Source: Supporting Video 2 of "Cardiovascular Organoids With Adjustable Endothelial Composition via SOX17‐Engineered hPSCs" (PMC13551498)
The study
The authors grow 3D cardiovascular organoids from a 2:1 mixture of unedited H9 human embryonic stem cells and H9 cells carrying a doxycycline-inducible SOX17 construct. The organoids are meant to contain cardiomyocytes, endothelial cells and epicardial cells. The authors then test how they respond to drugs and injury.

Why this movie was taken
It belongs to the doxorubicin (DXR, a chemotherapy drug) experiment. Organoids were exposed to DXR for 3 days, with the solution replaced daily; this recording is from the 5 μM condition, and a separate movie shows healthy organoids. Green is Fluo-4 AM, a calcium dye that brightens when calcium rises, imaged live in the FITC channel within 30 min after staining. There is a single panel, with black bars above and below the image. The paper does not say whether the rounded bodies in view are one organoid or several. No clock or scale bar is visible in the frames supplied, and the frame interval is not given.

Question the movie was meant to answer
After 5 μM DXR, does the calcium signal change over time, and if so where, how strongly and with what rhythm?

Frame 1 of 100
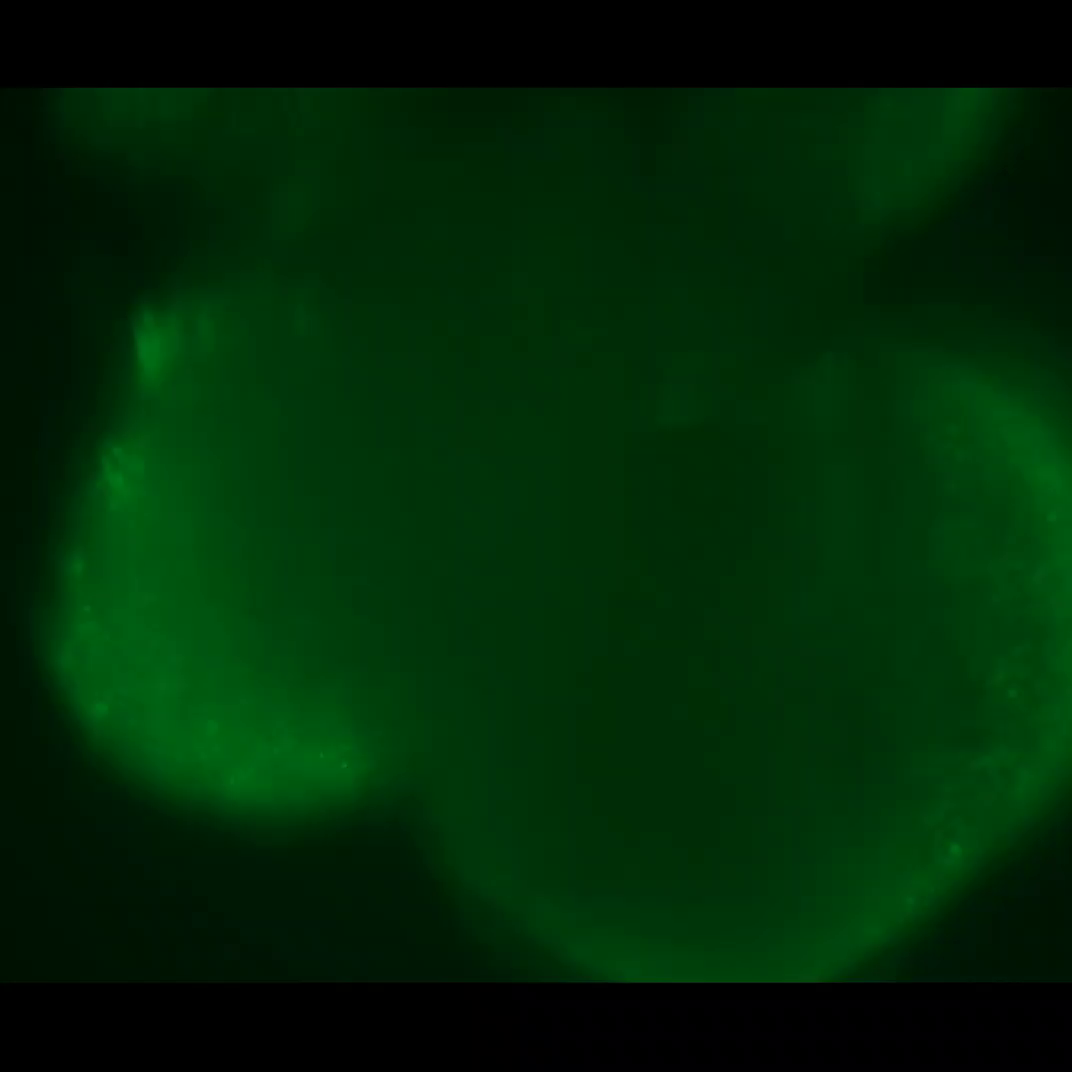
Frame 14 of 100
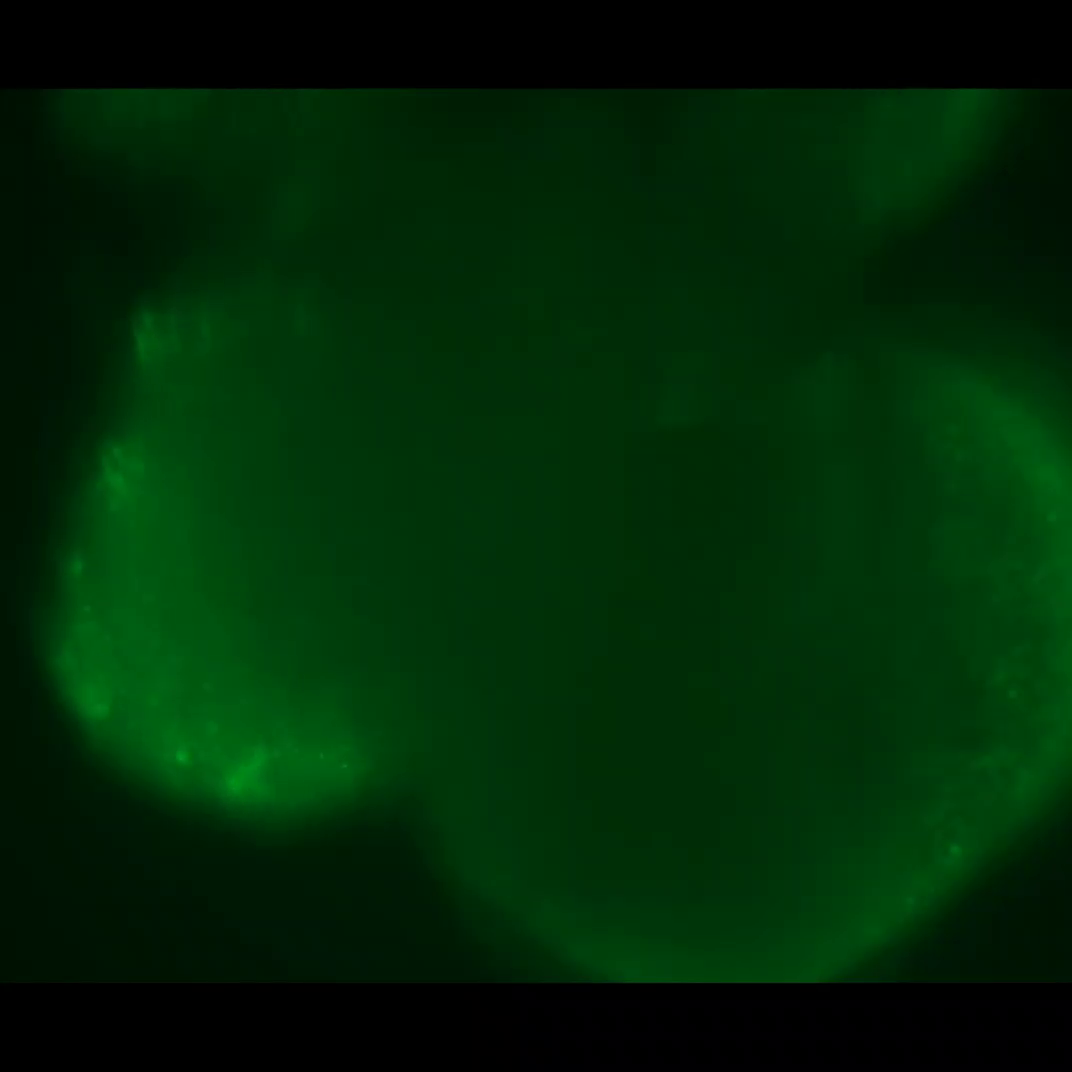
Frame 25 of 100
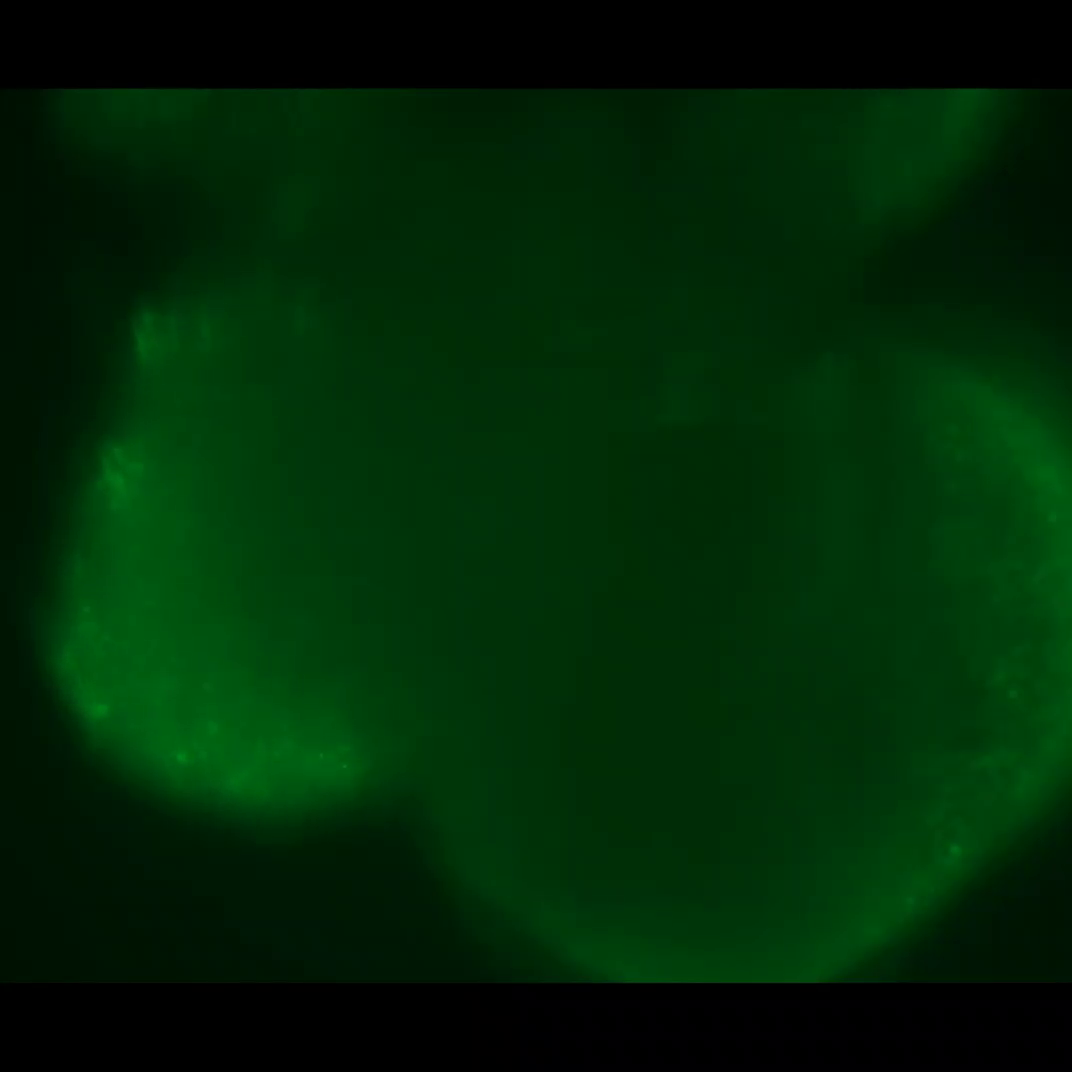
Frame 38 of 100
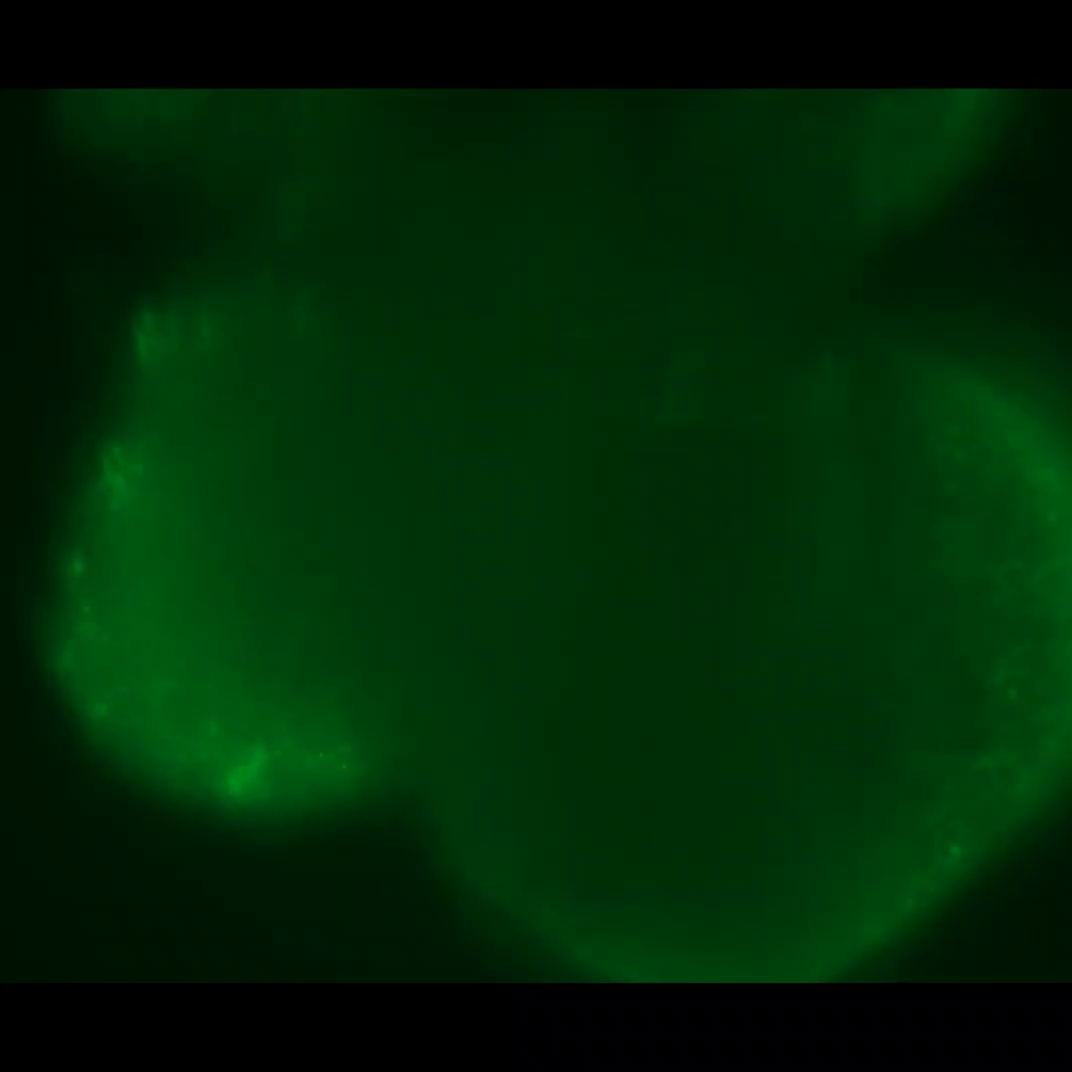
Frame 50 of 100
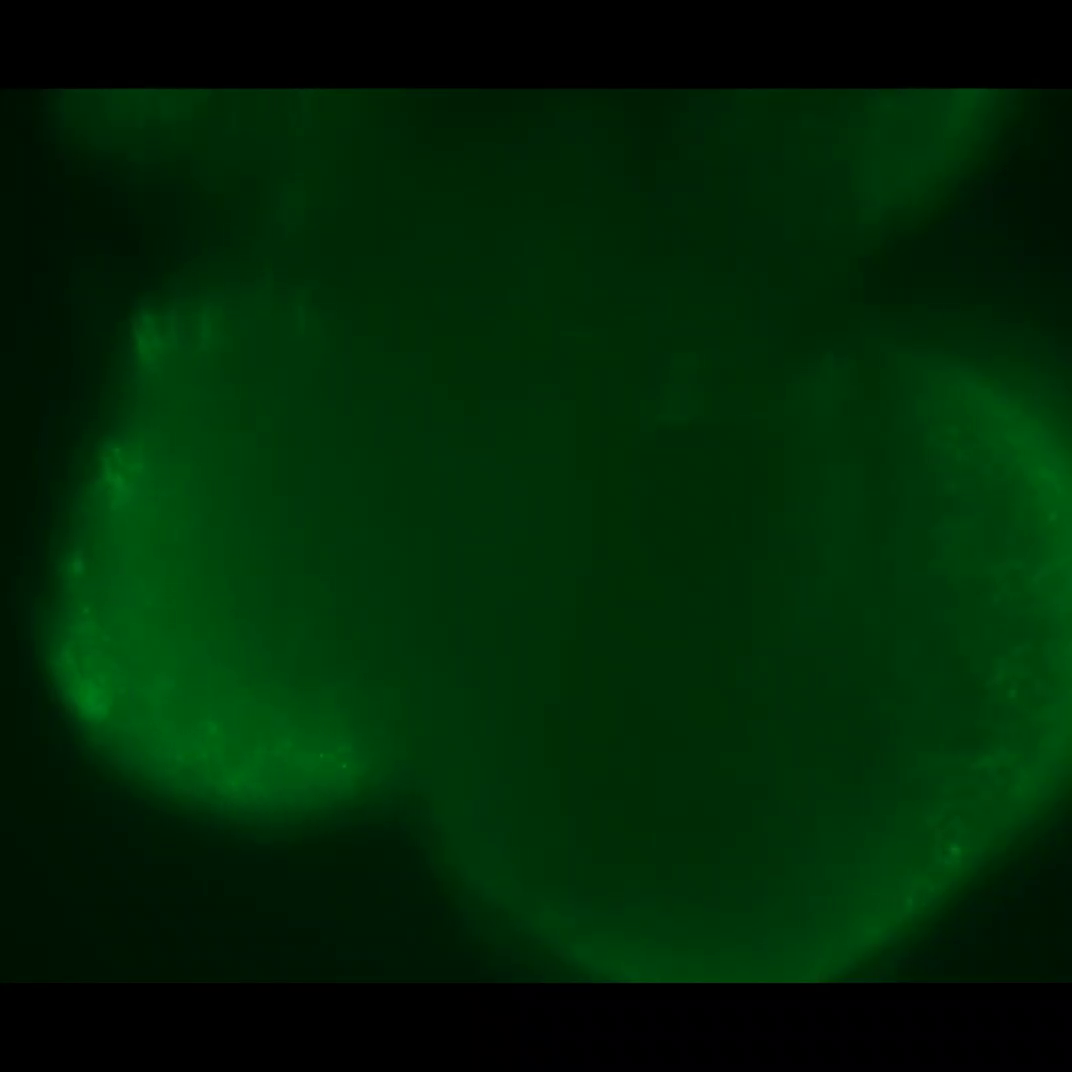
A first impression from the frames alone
Asynchronous single-site calcium cycling survives where a shared cardiac beat is absent. Seen: scattered cells or small clusters on the smaller lobe rise and clear repeatedly on different schedules. No wave crosses the lobe, no twitch is visible, and the speckled, dye-loaded rim of the larger neighbour shows no clear transient. The earlier notes describe the healthy organoid's rim as flashing nearly together. Known: coupled cardiomyocytes flash together through gap junctions. Inference: the phenotype may be loss of coupling, or loss of the muscle layer that leaves non-muscle cells active, and not simply a smaller beat. A single averaged amplitude trace would hide this difference.

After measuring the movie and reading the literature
Drug-treated heart organoid flickers in scattered patches
In the one doxorubicin-treated heart organoid filmed, five small patches on one lobe keep flashing with calcium without sharing a common beat, while the neighbouring lobe's edge shows no clear flash; the edge of the one healthy organoid filmed flashes together.

The cause cannot be tested here: there is one treated organoid, one different healthy one, and no cell stain, pacing or recording before the drug. What follows separates what is seen from what is inferred.

Seen. After 5 uM doxorubicin, five patches on the smaller lobe's margin brighten and fade repeatedly: 21 onsets in 100 frames. The strongest fires at frames 9, 34, 56, 77 and 97 and swings by more than 40%. The patches share no common beat: their synchrony index is 0.54, within the range from randomly shifted traces (0.42-0.77), whereas the healthy rim scores 0.95. None of 1,469 bins in the larger neighbour's rim rises by 5%, and nothing moves. The core observation holds for this movie.

Against the first reader's wording: the patches are 60-90 pixels wide and are not shown to be single cells. A faint interior strip of about 14,000 square pixels brightens within one frame interval at frame 54, so wider firing survives. One neighbouring pair correlates (r 0.39, p 0.01 before correction), and 7 of 9 late onsets have a partner within two frames; overall coincidences match chance (8 versus 8.7), but loose coupling is not excluded. Compression freezes 94% of rim bins per frame, so the quiet rim may hide activity below about 5%.

Inferred. Patchy survival fits best, at about 55%. The paper reports more than 80% cell death after six days of treatment and lost visible beating. Two of five patches have pulse widths near the healthy beat; three are broader or irregular, which leaves room for non-muscle cells. Pure gap-junction loss is less likely, because living but uncoupled muscle should flicker across the quiet rim. Ordinary organoid variation is not excluded.

The first reader suspected that averaging hides this. The whole frame varies by only 0.9%, but asynchrony alone reduces the active patches' mean only to 0.59 of the local swing; small active area (209 of 2,721 lobe bins) and background do most of the rest. The authors do not state their region.

The text reports disrupted beating and reduced amplitude, and describes no asynchrony. Figure 3 could not be opened, so it may show more. The nearest study of doxorubicin organoids found calcium grossly synchronized; laser injury of cardiac microtissue is known to silence tissue and cause asynchronous beating in 19%. What is left as new is one unreplicated doxorubicin example of a known kind.

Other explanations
1) Non-muscle cells (endothelial, epicardial, fibroblast-like) oscillating after muscle loss: about 20%. For: widths and irregularity of B, C and E, 3 of 5 domains. Against: stereotyped A and brief D. A mixture with the lead explanation is plausible. Test needed: cTnT/CD31/WT1 stain of the imaged cells; cannot be run.
2) Ordinary organoid variation or a lobe lacking good myocardium, unrelated to drug: about 12%. For: 1 treated versus 1 control; undrugged iPSC-CM clusters also lose synchrony (PMC4710702). Test needed: replicate vehicle movies; not available.
3) Selective gap-junction uncoupling of viable myocardium: about 8%. For: PMC12893397 cites connexin-43 impairment by DXR. Against: no local transients in the right rim; the strip event rises within one frame interval. Test needed: connexin stain or pacing; cannot be run.
4) Hidden weak synchronous beat: not excluded below about 5%; it could coexist with the local events.
5) Pure imaging artefact (drift, lamp, repeated frames): under 5%; checks negative.

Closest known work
NEAREST: PMC12893397 (opened, passages read): DXR on human iPSC 2D/3D cardiac organoids with per-cell Ca2+ imaging. Same: drug, tissue type, spatial calcium analysis, fewer cells. Differs: calcium stayed 'grossly synchronized' and transients lengthened. Left as new: one DXR organoid with no common beat among domains and an apparently silent neighbour.
PMC9662801 (opened, passages read): laser-killed centre of a cardiac microtissue loses calcium; asynchronous beating in 19% of tissues immediately and 4% at day 1. Same: cell death gives silent tissue plus asynchrony. Differs: physical focal injury. This makes the general pattern known.
PMC4361473 (opened): SALVO scores drug-reduced intercellular Ca2+ synchronization in hESC cardiomyocytes; 2D, no DXR result seen in the passages read.
PMC4710702 (opened): iPSC-CM clusters lose regional Ca2+ synchronization on the plate without drug.
PMC5059139 (opened): asynchronous single-cell Ca2+ oscillations before the first heartbeat; embryonic, drug-free.
PMC10656302 (opened): 72 h DXR alters calcium traces of hiPSC-CMs; no spatial result in the passages read.

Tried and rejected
Drift, repeated frames, and a global keyframe or lamp jump as causes. Onset coincidence as hidden coupling: 8 pairs within 2 frames versus 8.7 by shifting. 'Amplitude falls because of asynchrony' was narrowed: asynchrony index 0.59 is not enough to explain 0.9%. Comparing absolute F/F0 between movies was rejected: background 0 in Video 1 versus about 19 grey levels in Video 2; whole-frame 0.71 versus 0.009 carries that bias. Synthetic-beat injection not run: it would bypass the codec; the strip at about 5% is the visible positive case. No times in seconds: no frame interval.

